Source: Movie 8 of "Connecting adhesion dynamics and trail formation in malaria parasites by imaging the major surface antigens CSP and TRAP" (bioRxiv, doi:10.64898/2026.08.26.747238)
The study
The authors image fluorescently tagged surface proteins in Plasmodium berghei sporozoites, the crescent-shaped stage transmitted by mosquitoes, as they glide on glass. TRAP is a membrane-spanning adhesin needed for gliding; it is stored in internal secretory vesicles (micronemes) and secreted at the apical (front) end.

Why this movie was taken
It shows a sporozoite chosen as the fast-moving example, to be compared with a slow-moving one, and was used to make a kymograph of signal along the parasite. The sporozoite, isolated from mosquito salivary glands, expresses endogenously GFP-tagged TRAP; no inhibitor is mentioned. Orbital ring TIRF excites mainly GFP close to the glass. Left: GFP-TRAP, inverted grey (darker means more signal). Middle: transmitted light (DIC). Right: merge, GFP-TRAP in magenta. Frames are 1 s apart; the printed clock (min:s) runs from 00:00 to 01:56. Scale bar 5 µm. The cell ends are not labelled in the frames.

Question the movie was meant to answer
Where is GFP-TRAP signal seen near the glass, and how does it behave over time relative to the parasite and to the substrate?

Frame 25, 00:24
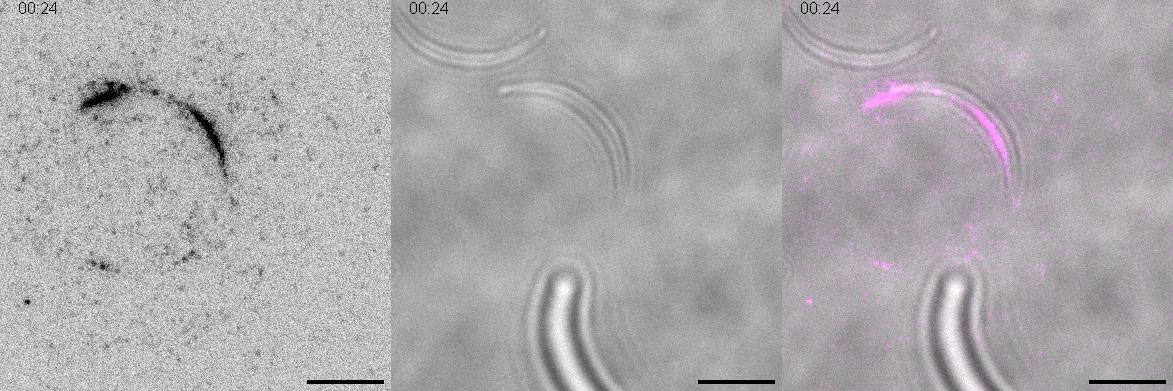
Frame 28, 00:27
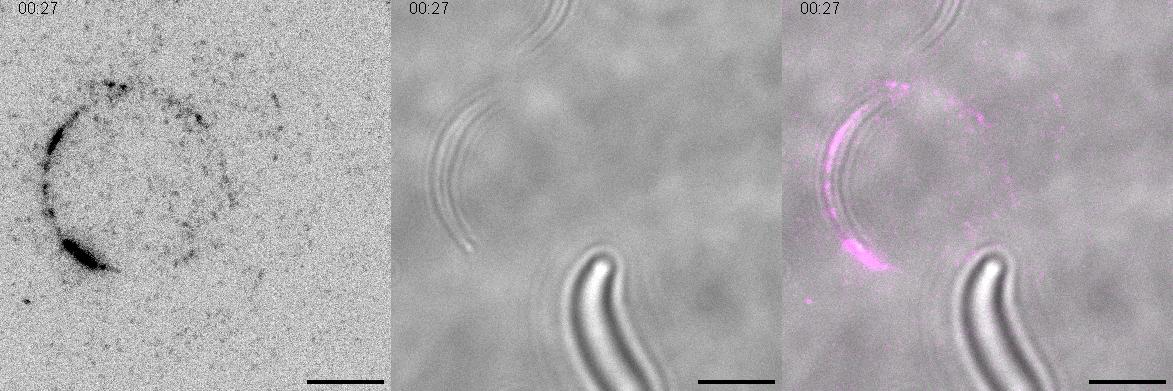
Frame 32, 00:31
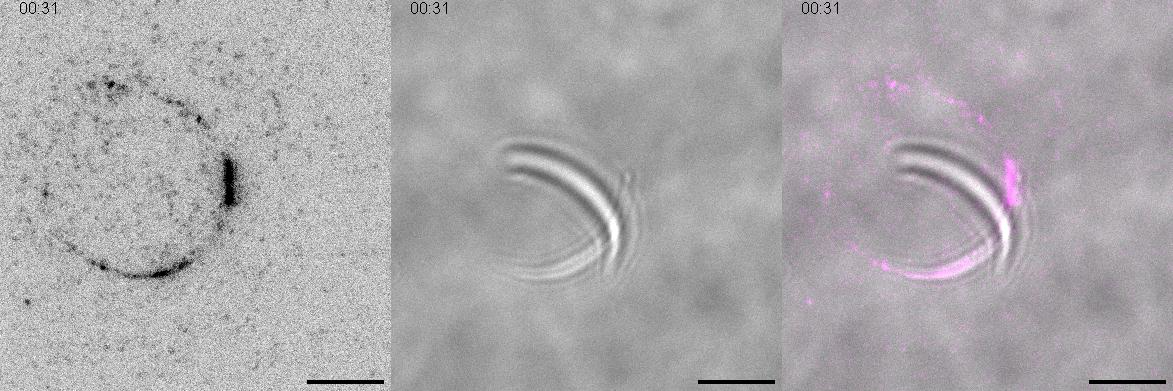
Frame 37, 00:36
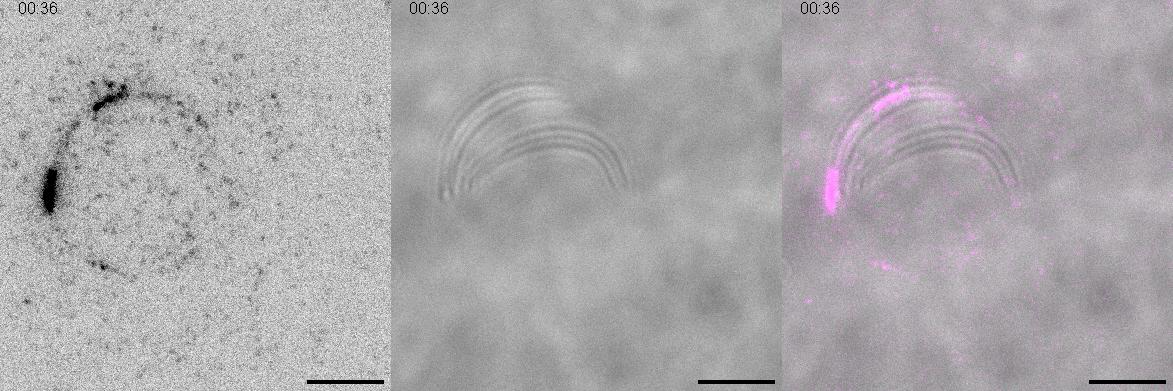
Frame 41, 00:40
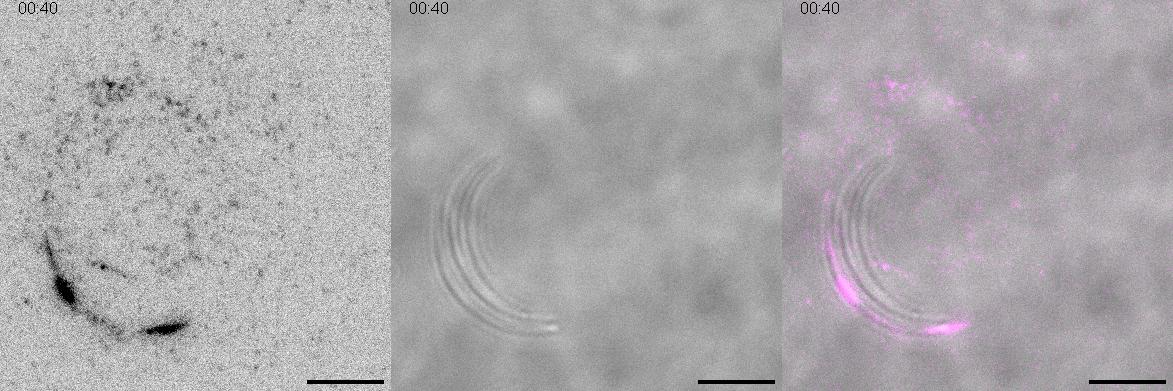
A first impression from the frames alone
Two TRAP-rich zones travel with the parasite at nearly constant spacing. Seen in frames: the rear patch usually stays about 7-8 µm behind the apical pool (up to about 9 µm) through severalfold speed changes, while the ground between often fades before the rear arrives. Adhesin anchored to glass should instead move backward relative to the cell. Established knowledge: TRAP is stored in micronemes that spare the nuclear region. Inference: the zones may be renewed contacts at fixed body positions, internal stores close to the glass on either side of the nucleus, or both. If internal, much of the signal in a kymograph would not report engaged adhesin.

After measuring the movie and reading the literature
Two TRAP zones ride along with the parasite
In one fast-gliding malaria parasite, the adhesive protein TRAP shows a front zone and a rear zone that travel with the cell about 9 µm apart, which the authors already plotted from this movie and attribute to stores inside the cell, not to grips on the glass.

What decides whether these zones are grips or stores cannot be tested here: there is no organelle marker, surface label or bleaching. The movie can say only which frame the zones belong to.

A sporozoite glides by secreting TRAP at its front, gripping the glass and carrying the grip rearward. A grip should stay still on the glass and slide back along the cell. The reader noticed that the two brightest TRAP zones ride with the parasite instead.

In this one cell that is correct. The front advances a median 3.7 µm per second, from nearly stopped to about 7. A rear zone is found in 117 of 117 frames, and in none of 117 when the same detector looks where there is no cell. It lies a median 8.8 µm of arc behind the front. The rear profile matches better in the parasite's frame than on the glass in 96 of 111 frame pairs. After the cell leaves, about 9% of the rear signal remains on the glass. One glass-fixed patch cannot be the main source.

"Nearly constant" needs a limit. Spacing ranges over several micrometres (5th-95th percentile 7.4-10.5) and falls weakly with speed (Spearman -0.22). Between the zones, the analysis does not tell body from glass once the mean profile is removed.

A slow cell is the control: in Movie 9 fine TRAP texture stays on the glass (r=0.65) and not on the body (-0.04), though at an easier speed. Elsewhere the pattern is uncommon: 1 of 4 other GFP-TRAP movies, and that one a cleavage mutant judged by eye. Movies 6 and 7 have a travelling front pool and only intermittent rear signal.

The best explanation, inferred, is internal TRAP close to the glass: micronemes in front, ER or another secretory compartment behind. It fits sparse surface TRAP in wild type and micronemal GFP-TRAP that does not recover after bleaching. The nucleus was not located. A surface site renewed at a fixed body position remains possible, and low residue does not exclude it because cleavage also clears TRAP.

The paper already reports this. It calls both signals fixed relative to the moving sporozoite, probably micronemes and potentially ER. Figure 4E,F marks and plots them from this movie, and Figure S6A labels them micronemal and ER. It says only presumed intracellular signals show in fast cells, which is the reader's kymograph warning. Added here are only a spacing value and a body-versus-glass test. The observation is real; the novelty is low.

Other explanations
1. One glass-anchored patch sliding back through the cell as the main source of the rear zone: <3%. It would fall back about 3.7 µm per frame; the rear zone stays in place over 324 µm of path.
2. Surface contacts renewed at a fixed body position: about 20% for the rear zone. For: weak correlation with speed, variable spacing, 9% residue exceeds the apical 4%. Against: body-frame fine structure persists. Not excluded.
3. Surface TRAP at the rear not engaged with glass: about 12%; likelier in Movie 10, where VAL accumulates surface TRAP.
4. Height or evanescent-field effect: probably modulates brightness (rear faint in frames 70, 79-80); CSP-GFP lacks the gap in other cells, but no second membrane marker exists in this cell, so its share is untested.
5. Drift, duplicate frames or a detector that always finds a peak: rejected (0.1 px, no duplicates, 0/117 in cell-free windows). Aliasing at 1 fps can hide moving sites between the zones but does not create a rear zone that also persists in slow steps.

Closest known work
Nearest: the source preprint 10.64898/2026.08.26.747238 (opened, passages and figures): same cell, same two zones, same reading, same kymograph caveat. Left over here: a spacing value and a body-versus-glass test.
PMC4948853 (opened, passages): PAT::GFP at 'the apical and posterior ends ... reminiscent of micronemes', co-labels with TRAP; micronemal GFP-TRAP does not recover after FRAP. Differs: no TIRF tracking; it also describes posterior regions devoid of micronemes, which speaks against posterior micronemes as the rear store.
PMC3406075 (opened, passages): wild-type surface TRAP is a 'faint dusting'; VAL accumulates it. Differs: fixed cells.
PMC12583564 (opened, passages): RICM sites form at the front and translocate to the rear. Differs: contact, not TRAP; sites move relative to the cell.

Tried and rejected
Rejected: duplicate frames, drift, detector bias (0/117 in four cell-free windows), one sliding glass patch. Inconclusive: whether the weak signal between zones is body- or glass-fixed (r 0.19 against 0.12); the -0.22 speed correlation. First tracking mis-assigned three frames, corrected and rerun after a script failure. Coarse correlation in Movie 9 favours zero shift partly because a slow cell overlaps itself, so fine structure was used. Nucleus not measured in DIC. Six literature searches returned no paper giving a body-frame spacing of two TRAP zones; only titles and openings were screened.

